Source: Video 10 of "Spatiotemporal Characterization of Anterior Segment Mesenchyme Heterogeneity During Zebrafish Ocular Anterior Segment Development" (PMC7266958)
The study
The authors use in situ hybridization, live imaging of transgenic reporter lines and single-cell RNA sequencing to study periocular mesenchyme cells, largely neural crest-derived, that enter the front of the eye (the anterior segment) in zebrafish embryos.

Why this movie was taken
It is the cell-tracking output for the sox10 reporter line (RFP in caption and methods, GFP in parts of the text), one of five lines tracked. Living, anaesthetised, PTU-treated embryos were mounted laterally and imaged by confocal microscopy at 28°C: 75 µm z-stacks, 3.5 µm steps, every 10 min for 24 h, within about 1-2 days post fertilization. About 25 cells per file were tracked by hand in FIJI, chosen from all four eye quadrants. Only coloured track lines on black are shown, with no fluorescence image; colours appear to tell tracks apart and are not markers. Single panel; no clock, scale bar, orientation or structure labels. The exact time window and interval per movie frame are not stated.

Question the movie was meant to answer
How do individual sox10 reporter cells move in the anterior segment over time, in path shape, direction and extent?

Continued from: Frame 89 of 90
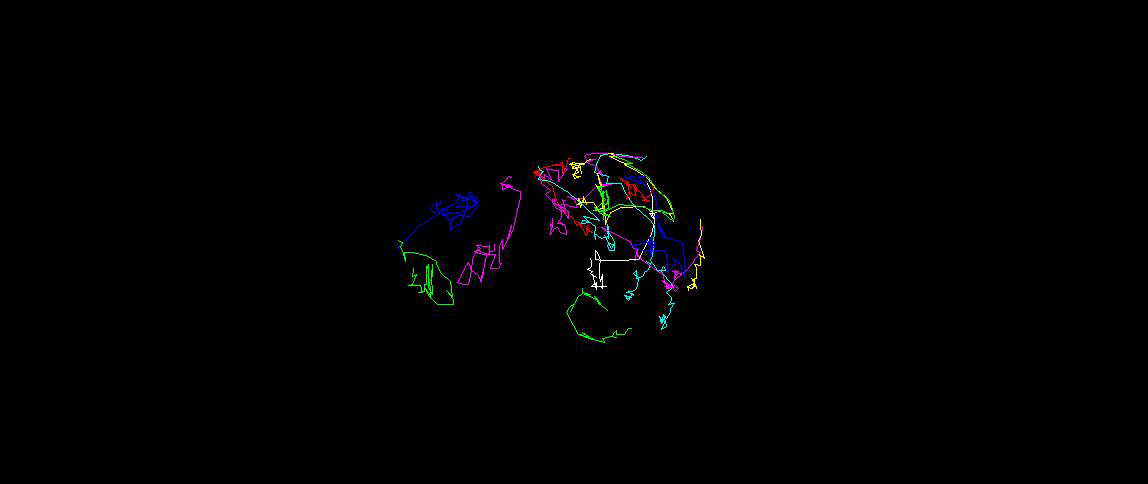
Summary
The tracked sox10-lineage cells, probably periocular neural crest, colonise the front of the eye one by one, alternating persistent runs with local searching. In other work, late-arriving zebrafish crest cells likewise cross the dorsal rim of the eye as individual mesenchymal cells, helped by lens signals (PMC7323998); these tracks show only the resulting paths. At frame 6, the cells form an open ring, probably around the optic cup, and move little. By frame 17, many circle the ring in both directions and a few turn inward. Inward runs are clearest from about frame 24 to 36, sometimes in pairs, but one pair runs back out. From frame 47, short, repeatedly redirected steps become common, and after frame 58 new path is added at about half the earlier rate, yet some cells still advance, and one sprints inward at frame 87. Opposed movements of neighbours make tissue drift an unlikely main cause. Whole paths vanish at frames 44, 46, 57, 58, 69, 82, 83 and 85, so late frames undersample the population, and lost tracks do not show death. The untracked gap in the middle shrinks to about 40% of its frame-6 width by frame 57 and hardly changes afterwards; no tracked cell enters its core.

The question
The movie answers this partly. Individual sox10-reporter cells follow varied paths: arcs along the ring (frame 17), straight inward runs (24–36), reversals (36, 57) and tangled local searching (47–81). Overall, there is inward movement from the periphery, mostly before frame 57, but it is uneven, reversible and set cell by cell. Extent ranges from near-confinement to crossing a whole sector; frame 57 shows how far inward most cells reach. It cannot give true speed, distance or anatomical direction, because it has no clock, scale or orientation, and depth is not visible. About 25 hand-picked cells, with staggered track endings, cannot establish how common each behaviour is, nor whether the core stays cell-free. The companion fluorescence movie of this line also shows reporter cells around a round dark centre, probably the lens region, that narrows but does not close. Its signal falls to about a third, so dimming could have ended some tracks; the tracks could not be matched to it reliably enough to place them on the anatomy.

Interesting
First, some cells travel as pairs along almost one path, then separate (frames 24–47). This could mean contact guidance or a shared matrix track. I am moderately sure of the pairing, less of the cause. Mosaic membrane labelling with automated 3D tracking would test it; ablating one partner would show whether the other depends on it.

Second, cells arriving at different times turn near one spot on the inner flank, then leave on different headings (frames 25, 57, 87). It could be a matrix gap, vessel or rim feature acting as a branching point. My confidence is low to moderate. Imaging laminin and vessel reporters alongside the cells, then ablating the spot, would test this.

Third, a long-lingering cell sprints late (frame 87), so lingering need not mean differentiation. It may reflect switching between unstable and stable polarity. Confidence is low, because a tracking switch could mimic it. Photoconverting single cells and imaging an actin or Rac reporter at shorter intervals would test it.

